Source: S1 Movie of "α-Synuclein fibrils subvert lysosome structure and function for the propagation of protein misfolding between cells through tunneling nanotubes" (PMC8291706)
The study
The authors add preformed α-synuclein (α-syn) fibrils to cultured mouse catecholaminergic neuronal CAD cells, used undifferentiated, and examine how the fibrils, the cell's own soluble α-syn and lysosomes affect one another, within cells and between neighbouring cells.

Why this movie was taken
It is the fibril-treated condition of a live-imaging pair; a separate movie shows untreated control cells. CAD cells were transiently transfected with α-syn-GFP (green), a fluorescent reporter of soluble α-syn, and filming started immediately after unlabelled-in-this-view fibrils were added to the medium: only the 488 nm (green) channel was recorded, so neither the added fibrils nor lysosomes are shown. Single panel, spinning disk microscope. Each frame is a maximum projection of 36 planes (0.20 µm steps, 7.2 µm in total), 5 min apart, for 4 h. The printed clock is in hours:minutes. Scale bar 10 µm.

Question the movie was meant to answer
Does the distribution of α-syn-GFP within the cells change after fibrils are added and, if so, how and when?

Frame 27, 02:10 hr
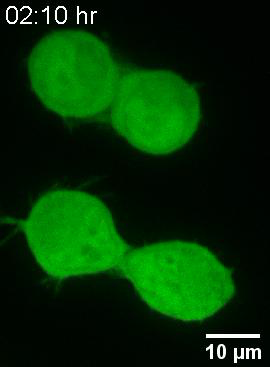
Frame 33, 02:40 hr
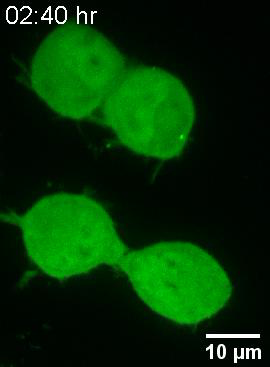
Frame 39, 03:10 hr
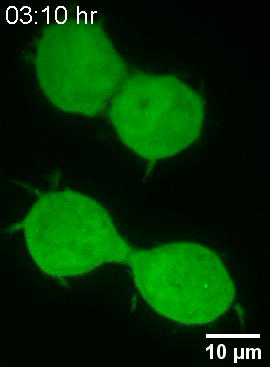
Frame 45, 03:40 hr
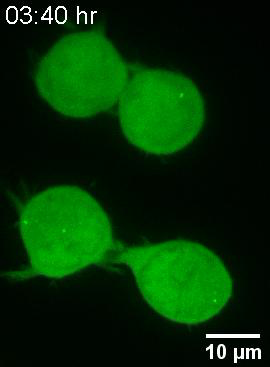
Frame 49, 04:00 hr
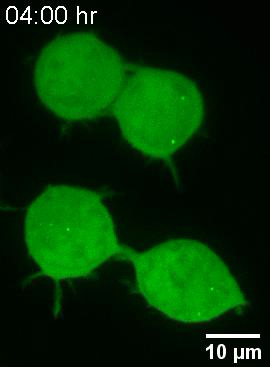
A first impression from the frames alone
Α-Syn-GFP foci appear in several cells within about an hour, after a lag of about 2.5 h. Seen: the α-syn-GFP pool stays diffuse until about 02:30. Lasting puncta then appear in the upper right cell (02:35), the lower right cell (02:45) and the lower left cell (03:30), with a brief one at the edge of the upper left cell (03:15–03:20). Established: fibrils must bind and be taken up, and cytosolic reporter can meet them only if it reaches them, for instance across a damaged or bypassed endolysosomal membrane. Inference: the delay and clustered onset suggest a shared slow step, such as fibril settling, endosome maturation or membrane damage. A random focus rate starting at time zero fits less well, but four cells cannot exclude chance. Cells do not visibly dim when foci form, so each focus takes little of the soluble pool.

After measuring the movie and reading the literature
Protein specks appear hours after fibril uptake
After α-synuclein fibrils are added, three of four filmed cells stay evenly green for about two and a half hours and then gain small lasting bright specks, a delay the paper itself gives as about two hours and which its own figure suggests is not due to slow fibril uptake.

What could not be tested comes first. Nothing here measures membrane damage, lysosomes or fibrils at the moment a focus forms, and there is one treated field of four cells and one unmatched control. The cause of the delay is therefore untested.

The observation holds. α-Syn-GFP is diffuse at first, and lasting foci then appear in 3 of 4 cells: upper right at 02:35, lower right at 02:45 (02:55 under stricter linking) and lower left at 03:30. The upper left has only a brief spot near 03:15-03:20. At five thresholds no run of three or more frames begins in any cell before 02:35. Synthetic spots of 30% and 45% were recovered equally well early and late, but 20% spots were mostly missed throughout, so faint early foci cannot be excluded. The upper right cell shows no focus at 03:05-03:15, and a shallow stack may be why. Each focus holds about 0.06% of the cell's signal, so dimming could not have been seen. The control has only single-frame hits.

This is the result the movie was made to show. The paper states that seeding appears at about 2 h and increases, and S5A prints hourly stills of these cells with arrows. Per-cell times are the only addition.

The interpretation is partly supported. S5A includes the fibril channel: puncta are in 4 of 4 cells by 1 h while green is still diffuse. Settling or bulk uptake is thus an unlikely slow step, and bleed-through is unlikely. What remains is a step after uptake, or growth to visible size. The paper's rare aggregates at 1 h in fixed cells favour visibility as part of the answer. Its galectin-3 figure is at 18 h; the order damage-then-inclusion was filmed in a different cell line.

A shared lag is not shown. A constant rate gives a 9% chance of no onset before 02:35, or 1% given three events, in four cells tested after looking. The fourth cell took up fibrils yet has no lasting focus, onsets span 55 minutes, and the first cell to respond was not the brightest in fibrils or reporter. Green debris lay beside the upper cells at the first onset but was not detected at the other two, so capture is possible for one of three.

The S5A fibril panels labelled 02:00 and 03:00 look identical by eye, so I did not rely on them.

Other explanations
Probabilities are rough and overlap.
1. Visibility threshold: small seeds form early and cross detection late. About 40%, a sub-case of the best explanation. For: 20% spots recovered only about 15-18%; fixed aggregates at 1 h. Against: none measured here.
2. Membrane damage or endosome maturation as the timer (reader's idea): about 25%, also a sub-case. For: a check in other cells, Fig 3 at 18 h. Not tested at 0-4 h.
3. Chance timing at a constant rate in four cells: about 20%. For: unconditional 0.089. Against: conditional 0.013.
4. Settling or bulk uptake sets the lag (reader's first example): about 5%. Against: puncta in 4 of 4 cells at 1 h; single stills, projection unstated.
5. Capture of extracellular green debris: about 8%. For: debris lies beside the upper pair at 02:35, the frame of UR onset, and is conspicuous from 02:05. Against: no extracellular spot was detected at LR frame 34 or LL frame 43, so 1 of 3 onsets; control debris at 03:00-03:30 leaves no lasting focus.
6. Alexa 568 bleed-through: under 3%; red puncta at 1 h without green foci.
7. Foci drifting into the imaged depth: about 5% for onset; explains gaps better than 3 cells changing from no run to several.

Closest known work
Nearest: PMC8291706 (source, opened): same movie, same delay in words, same control, lysosome association. Left over: per-cell times (02:35, 02:45-02:55, 03:30, none lasting by 04:00), a refinement only.
PMC5550496 (opened, passages): H4 cells, live galectin-3 before α-syn inclusions; differs by split-Venus reporter and imaging after 2 days of fibrils, no lag from addition.
PMC3636263 (opened, passages): α-syn aggregates rupture lysosomes after endocytosis; no reporter-focus timing in the passages read.
PMC8857012 (opened, passages): seeding depends on α-syn level; its lag times are RT-QuIC, not cells.
PMC12808593, PMC13392030, PMC12758206: not opened, search openings only.

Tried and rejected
Difference-of-Gaussians detection was edge-dominated, replaced by ring contrast; one script crashed. Onset rechecked at five thresholds and two link distances: only LR moved, by 10 min. Looser thresholds add early hits (at 7%: LR 16, LL 7, UL 1 in frames 1-31) but no run of 3. The 02:20 spot at the LR edge is bright but lasts one frame and is not counted. Extracellular specks counted. Colocalisation abandoned: dense fibril clusters and look-alike 2 h/3 h panels. Searches for published live onset times found no closer match; several returned off-topic papers, so absence is weak evidence.

